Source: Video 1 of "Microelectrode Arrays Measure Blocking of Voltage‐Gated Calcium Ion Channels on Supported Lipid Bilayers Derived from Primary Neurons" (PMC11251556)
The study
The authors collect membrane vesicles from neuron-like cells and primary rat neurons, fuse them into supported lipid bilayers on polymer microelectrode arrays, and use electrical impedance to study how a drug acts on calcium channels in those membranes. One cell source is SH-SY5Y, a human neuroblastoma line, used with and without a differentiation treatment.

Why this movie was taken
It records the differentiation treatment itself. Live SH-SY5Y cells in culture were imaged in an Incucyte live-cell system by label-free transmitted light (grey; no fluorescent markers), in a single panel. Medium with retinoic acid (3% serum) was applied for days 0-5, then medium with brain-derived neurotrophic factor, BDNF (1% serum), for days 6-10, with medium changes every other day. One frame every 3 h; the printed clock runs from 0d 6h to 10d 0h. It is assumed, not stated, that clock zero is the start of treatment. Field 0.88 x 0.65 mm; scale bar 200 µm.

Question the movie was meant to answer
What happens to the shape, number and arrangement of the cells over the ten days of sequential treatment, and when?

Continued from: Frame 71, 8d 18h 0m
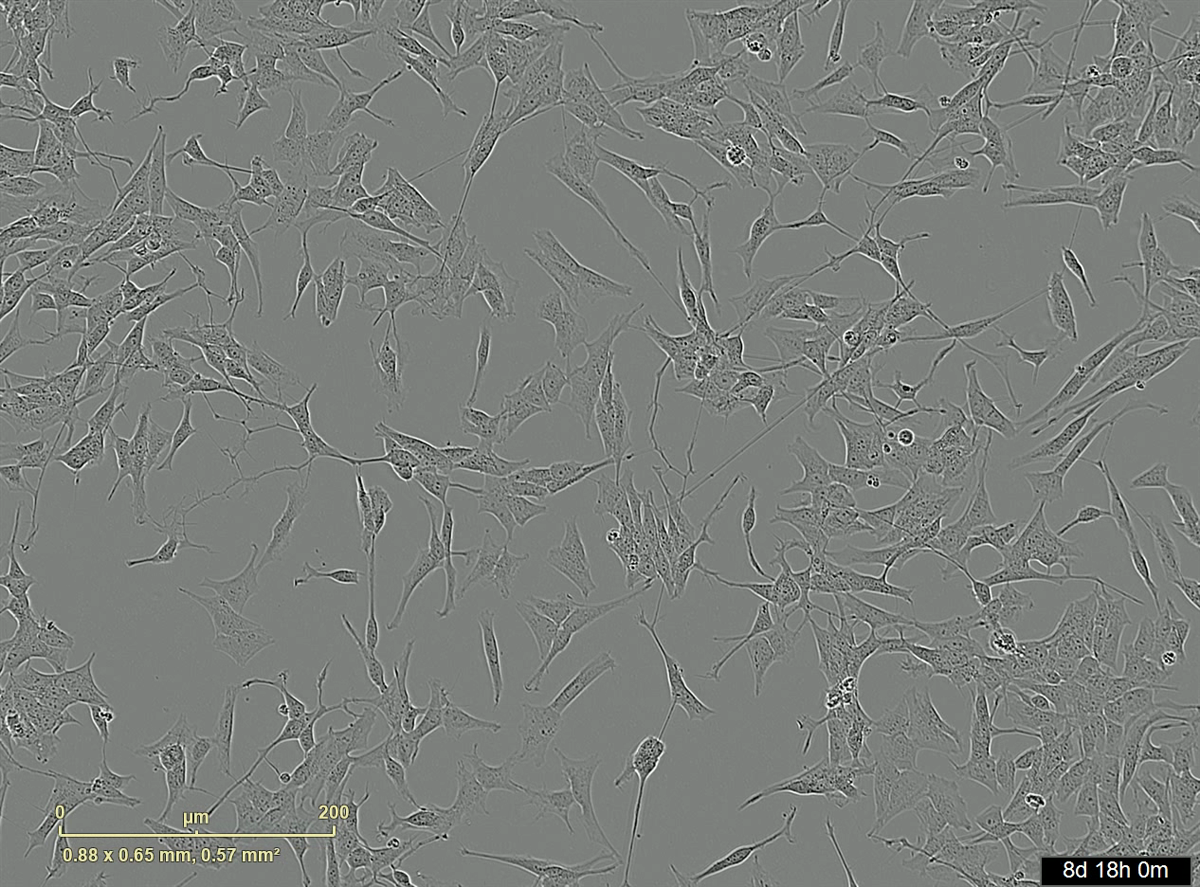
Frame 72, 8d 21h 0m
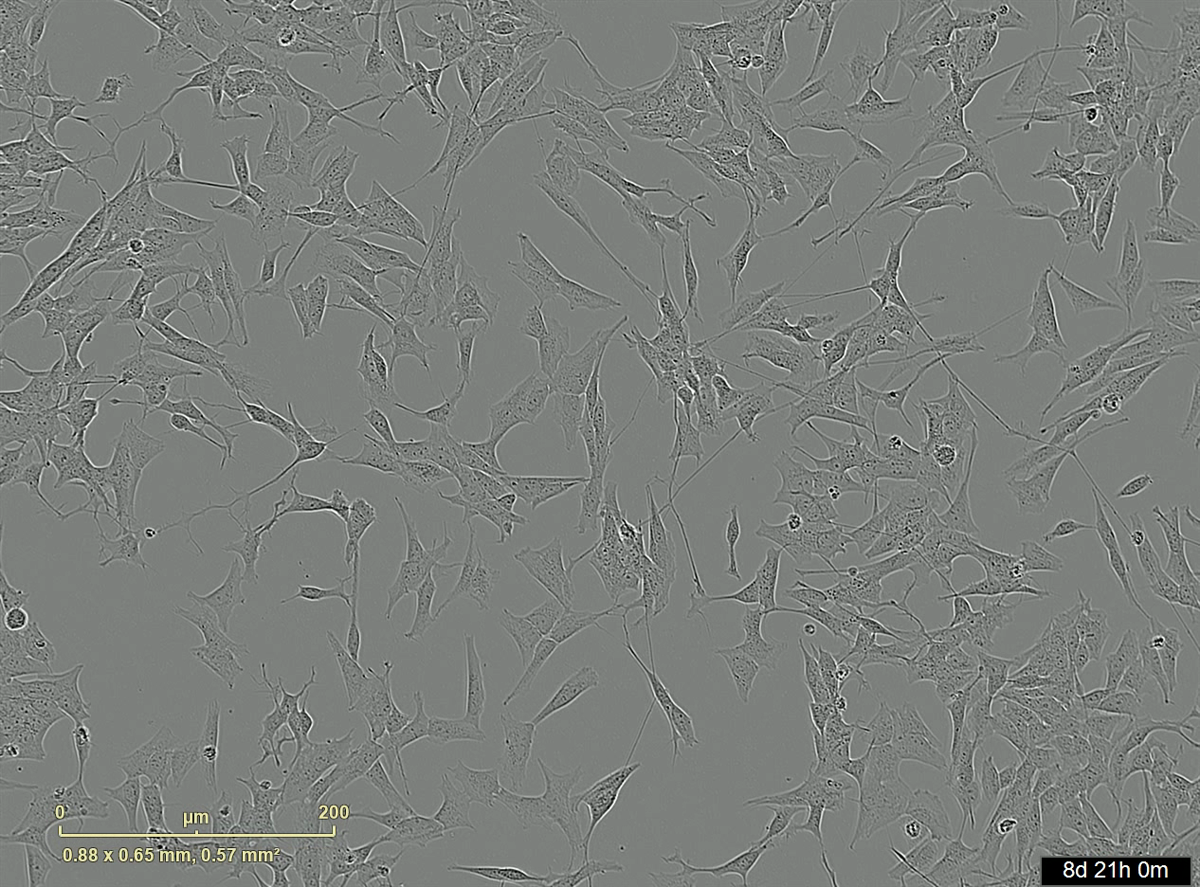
The culture keeps remodelling its fine processes, pruning branches faster than main shafts. At the end of the left-hand chain, most of the winding branches have gone within 3 h, but a shaft of about 120 µm still follows nearly the old route, with a fine side branch and a small rounded body at its far end. A shaft that outlasts its branches probably has more microtubules and firmer adhesion than they do. Elsewhere outgrowth continues: on the right, straight thin processes of nearly 100 µm now cross open substrate and meet spindle cells, while a fine link still runs from the central cluster.

The cell below that cluster, rounded at 8d 18h, has re-spread as a single broad spindle. A thin thread still ties it to a second spindle above, which was already there while the lower cell was round. Re-spreading makes early death less likely; I see no clear second daughter, so division is unproven and a temporary contraction remains possible.

Some granular bodies in the lower-right sheet disappear while another cell rounds up above it, so turnover persists. The sheet itself stays broad and packed.

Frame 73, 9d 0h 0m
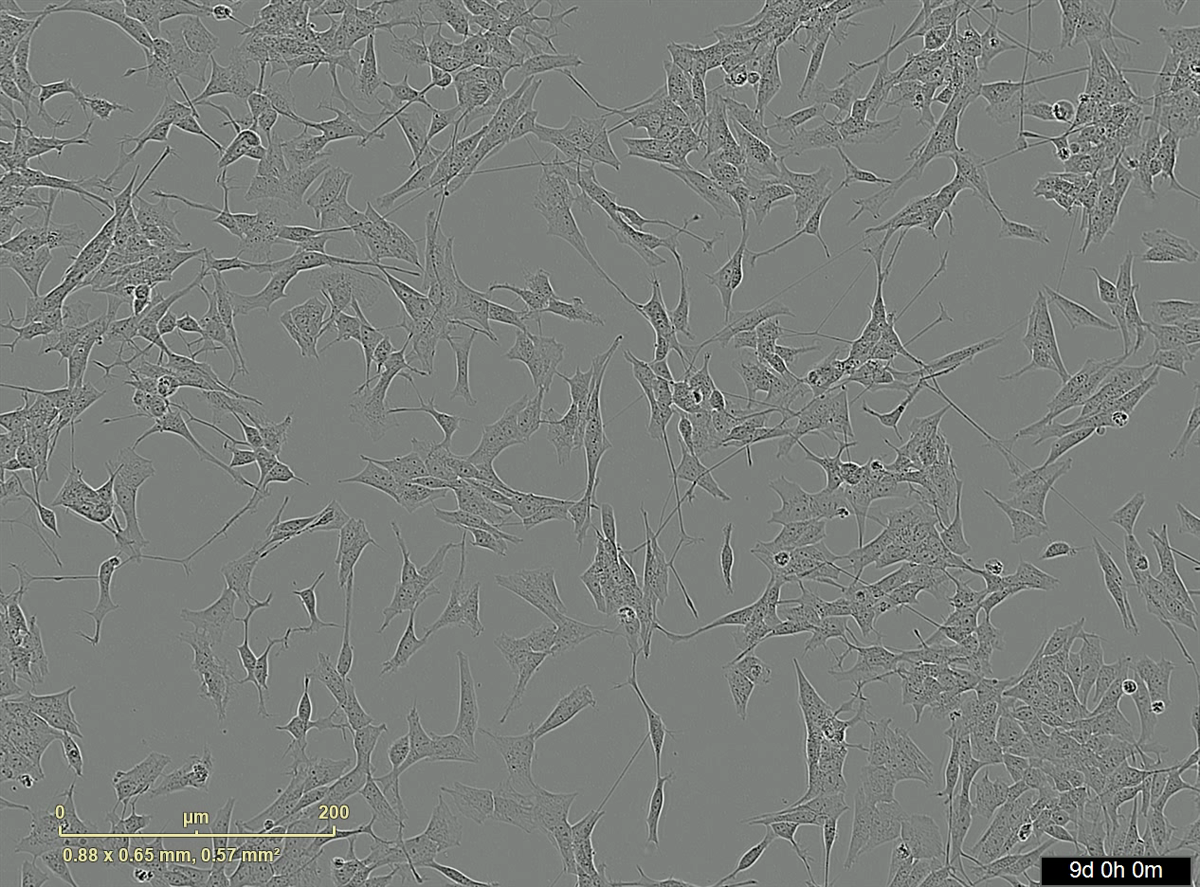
The cells keep exchanging and pulling on processes, but more of these are now straight and end on other cells. At the end of the left-hand chain, the winding shaft has straightened: the cell has shifted back toward its neighbours, and its process runs straight for about 80 µm to meet a fine thread from a small cell near where the small rounded body lay. That body may have re-spread as this cell. Such straightening suggests tension between adhesion points.

Below the central cluster, two slender bodies now lie in line on the descending path where one spindle was visible 3 h ago. They occupy the place of the upper spindle, not of the cell that rounded at 8d 18h; that cell lies further down and to the side, still joined to them by a straight thread. The pair therefore says little about whether the rounded cell divided, and may have come from two overlapping cells or from migration.

At upper right, cells draw into a tighter, granular clump crossed by long, straight processes, so contact grows alongside probable death. Many broad cells remain, and the field holds the fuller cover it reached by 8d 18h.

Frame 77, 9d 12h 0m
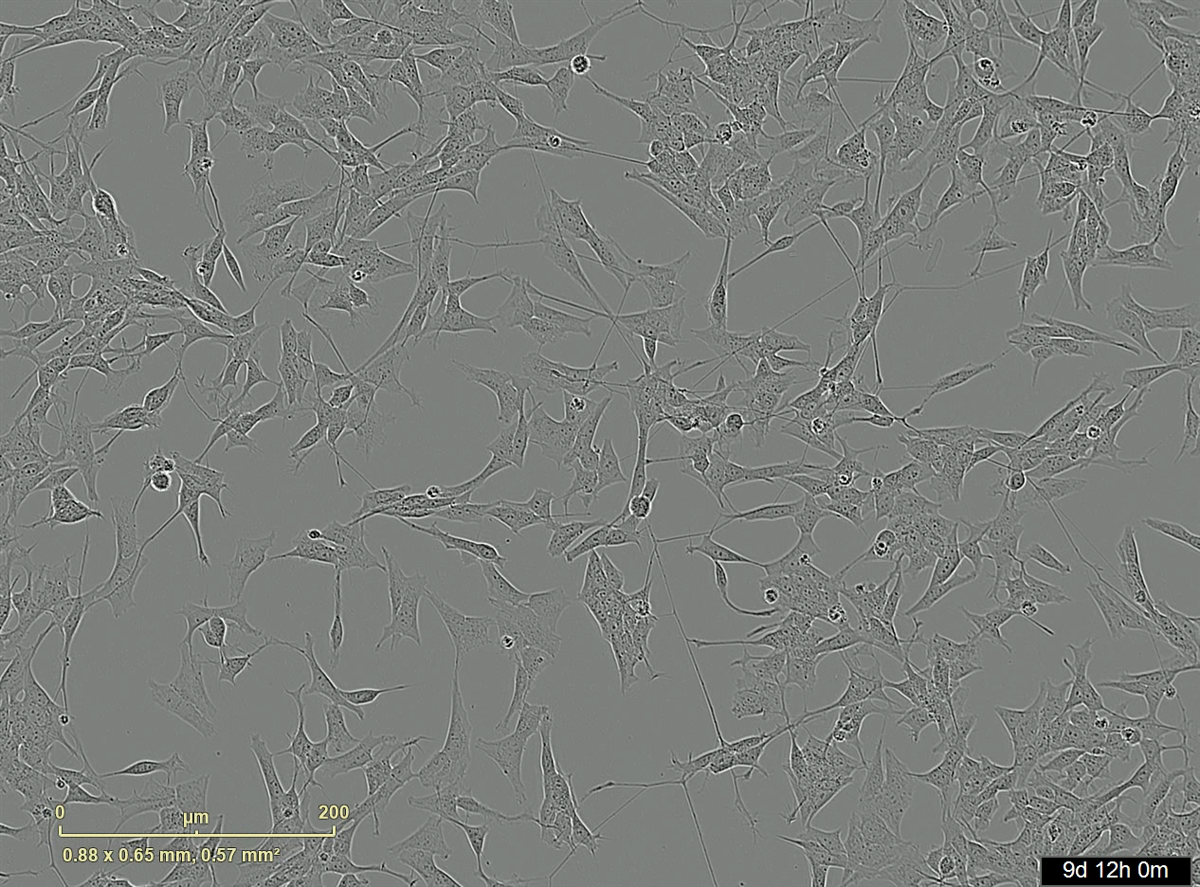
The cells hold some long, taut processes while exchanging the bodies around them, and the field goes on filling, with covered area rising from 54% to 57%. No clear medium-change clearance occurs. Below the central cluster, the two in-line bodies have left their path by 9d 3h, so that arrangement was temporary. By 9d 9h a taut process runs down past the cluster along a nearby route, and at 9d 12h a process about 150 µm long on nearly the same line ends on a multipolar cell group, which sends further thin branches onward. Straightness implies tension between adhesion sites; either growth-cone advance or migrating bodies drawing out a tether could have produced it.

At upper right, the tight granular clump has opened into spread, linked cells, so I gave too much weight to death there; reversible contraction probably contributed. Rounded, granular bodies still dot the culture, and on the left a round pair appears within 3 h beside a spread cell, through division, death or drifting in. Many broad cells keep packing together, so the population remains mixed.

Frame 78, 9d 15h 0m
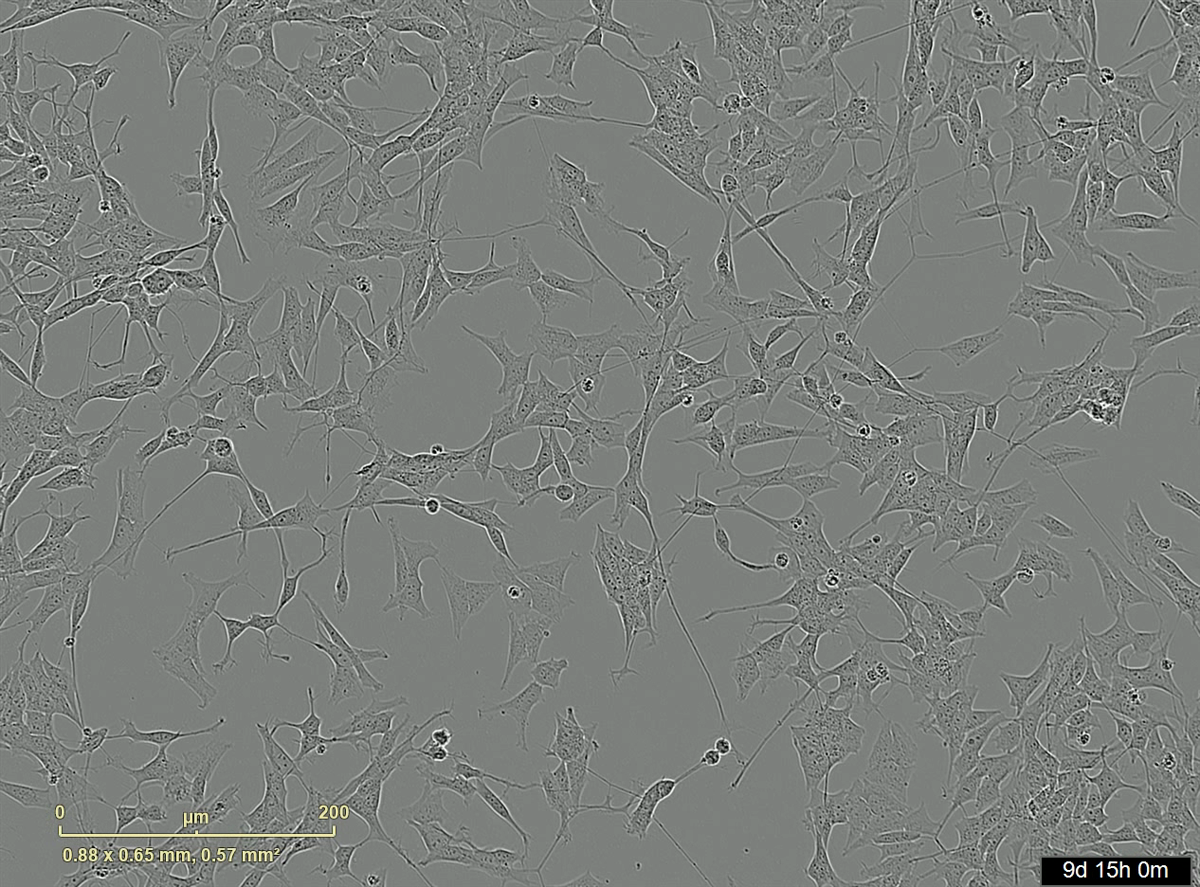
The cells now combine persistent processes with fast local contraction, and this does not follow a visible medium change. Below the central cluster, the multipolar group has moved apart, yet the taut process it met remains straight along nearly the same path, as it has since 9d 9h. It ends in a faint, spread tip beside two small round bodies, which a strand still joins to a cell displaced from the group. A free tether should have slackened or recoiled, so the tip is probably anchored, either to the substrate by its own adhesions, as a growth cone would be, or indirectly through those bodies.

On the left, the packed chain draws into thicker, partly rounded bodies and opens gaps crossed by thin, angular processes. Some may be new outgrowth, but others could be strands left attached as cell bodies contract. Such activity this late weakens medium change as the sole trigger.

Within the right-hand group, a compact refractile clump forms, through death or strong contraction. Granular bodies and broad sheets persist while covered area still creeps up, to about 58%.

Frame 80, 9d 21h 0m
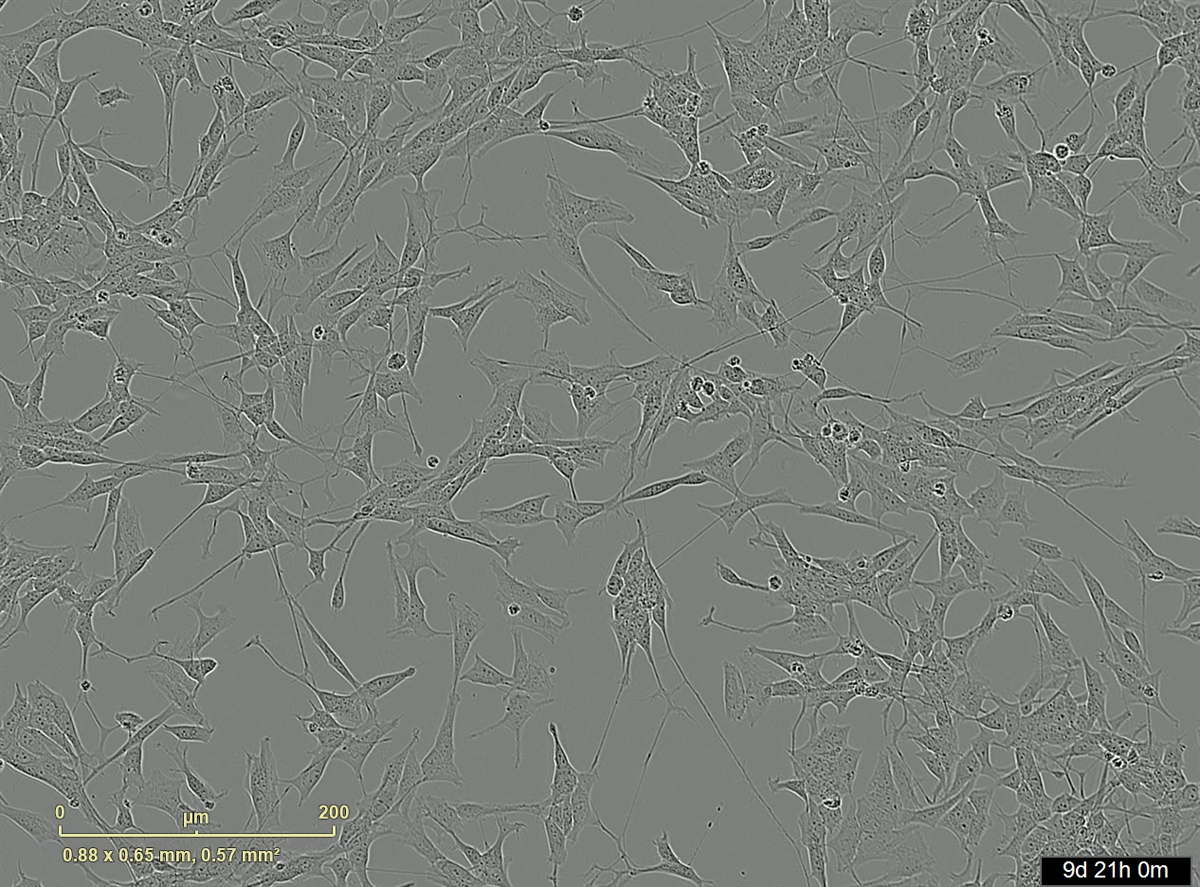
The cells again pair local contraction with fine outgrowth. Below the central cluster, a broad, flat group of cells draws into a compact clump while thin processes fan out beneath it, one branched and another at least 180 µm long. The long one follows a path near the earlier taut process but slants further outward and reaches further, so it may be the same process extended and shifted, or a replacement. Contraction alone could leave strands behind as cell edges withdraw, but strands reaching well beyond the group's former edge, with branches, favour active microtubule-supported extension.

On the left, the thickened bodies largely re-spread and their angular strands are exchanged for other links, so that contraction was mostly reversible. On the right, the refractile clump gives way to a loose bundle of elongated cells, which favours contraction over wholesale death, though some dead cells could have detached.

Rounded, granular bodies gather around the central cluster, suggesting continued turnover without a medium-change clearance. Broad cells persist beside fine-process bearers, leaving differentiation uneven.

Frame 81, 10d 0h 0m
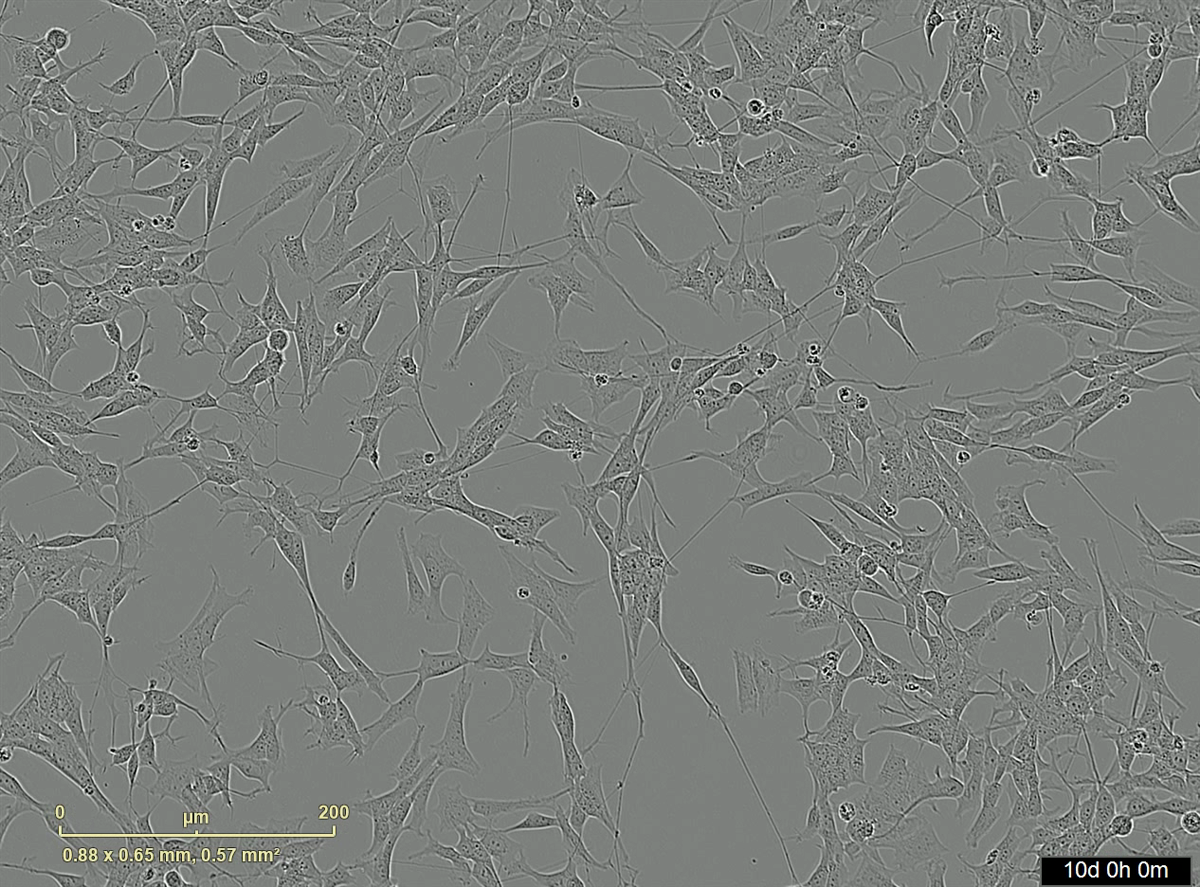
The cells below the central cluster now appear to move their bodies along processes already laid down. The compact clump loosens: a spindle-shaped body occupies the long oblique process, about 55 µm beyond the clump's former edge, and the process keeps nearly the same path and still reaches well over 100 µm ahead. The formerly branched process beside it has become thicker and straighter, without a clear body on it. This resembles nucleus and cytoplasm being pulled into a leading process, probably by actomyosin and microtubule motors, although a neighbour could be crawling along it. These processes may therefore guide migration rather than be stable axons.

Above the cluster, a new straight thread of about 110 µm drops from the upper sheet to meet processes of cells below, replacing the angular branches; outgrowth or tethering could explain it. A nearby broad cell gains a granular mass, perhaps a dying cell on top.

Rounded bodies remain without clearance. The culture ends at about 60% cover, against 34% at 6 h, and rich in long contacts, but broad cells and rapid exchange persist, so differentiation looks partial.

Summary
SH-SY5Y cells balance division, death, migration and neurite outgrowth. Retinoic acid is known to slow cycling, prime neuronal genes and raise TrkB, through which BDNF supports survival and outgrowth. At 6 h, flat or spindle-shaped cells sit in separate islands covering about 34% of the field, with few long extensions. By 1d 12h the islands have loosened and cover reaches about 43%. It then stays at roughly 40–44% to about day 7 while cells rearrange and turn over. One cell grows a process of nearly 200 µm by day 4, then apparently divides at 5d 3h, leaving only a thread. Elongated chains form by 5d 6h. Fine, sometimes branched processes are most abundant from about 6d 9h to 7d 9h, shrink sharply at 8d 0h and recover by 8d 6h. From day 8 cover climbs steadily, to 54% at 8d 18h and about 60% at 10d, while cells repeatedly contract, re-spread and exchange long, straight contacts, and some routes outlast the bodies on them.

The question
The movie answers this partly. Cell shape shifts from mostly broad and polygonal (0d 6h, 4d 0h) to a mixture with slim, process-bearing cells, clearest from 6d 3h and abundant by 8d 18h–10d 0h. Covered area rises in two phases, by 1d 12h and again from about 7d 12h to the end, with a plateau between. Because later bodies are often slimmer, cell number probably follows, though cells were not counted individually and immigration may contribute. Islands become chains by about day 5, then a crowded, changing web of contacts. Rounded cells clear near days 2, 4, 6 and 8, matching medium changes every other day. Broad cells persist, so differentiation looks incomplete. Without untreated or single-factor controls, the movie cannot assign changes to retinoic acid, BDNF, serum reduction or crowding, nor show synapses or neuronal identity.

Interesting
1. Near 8d 0h, fine processes shrank as rounded cells cleared, then regrew within about 6 h; fine outgrowth also rose after the 6d 0h clearance. Medium changes may detach weak tips and then promote regrowth through BDNF, nutrients or simple recovery, but late outgrowth without clearance shows they are not the only trigger. Confidence is moderate for the timing, low for the cause; compare continuous BDNF perfusion, mock changes and TrkB inhibition while tracking neurites.

2. Below the central cluster, bodies lay along a process route that persisted from 6d 21h to about 7d 12h, and one body appeared to move along a process already in place (9d 21h–10d 0h). Processes may guide migration rather than become axons. Confidence is low to moderate, because a neighbour could be crawling; label nuclei and sparse membranes, image every few minutes, and inhibit myosin II or dynein.

3. A cell with a long process apparently divided (5d 3h), broad cells persisted, and the field resumed filling after the likely switch to BDNF. Process length may therefore be a poor sign of cell-cycle exit, and BDNF may support survival of cells that still divide. SH-SY5Y cells can also adopt an interconvertible, more mesenchymal state (PMC9463316), which might account for some broad cells and would leave a mixed membrane source for vesicles. Confidence is high for mixed shapes and late filling, low for the cause; combine lineage tracking and EdU with neuronal, mesenchymal and calcium-channel markers.

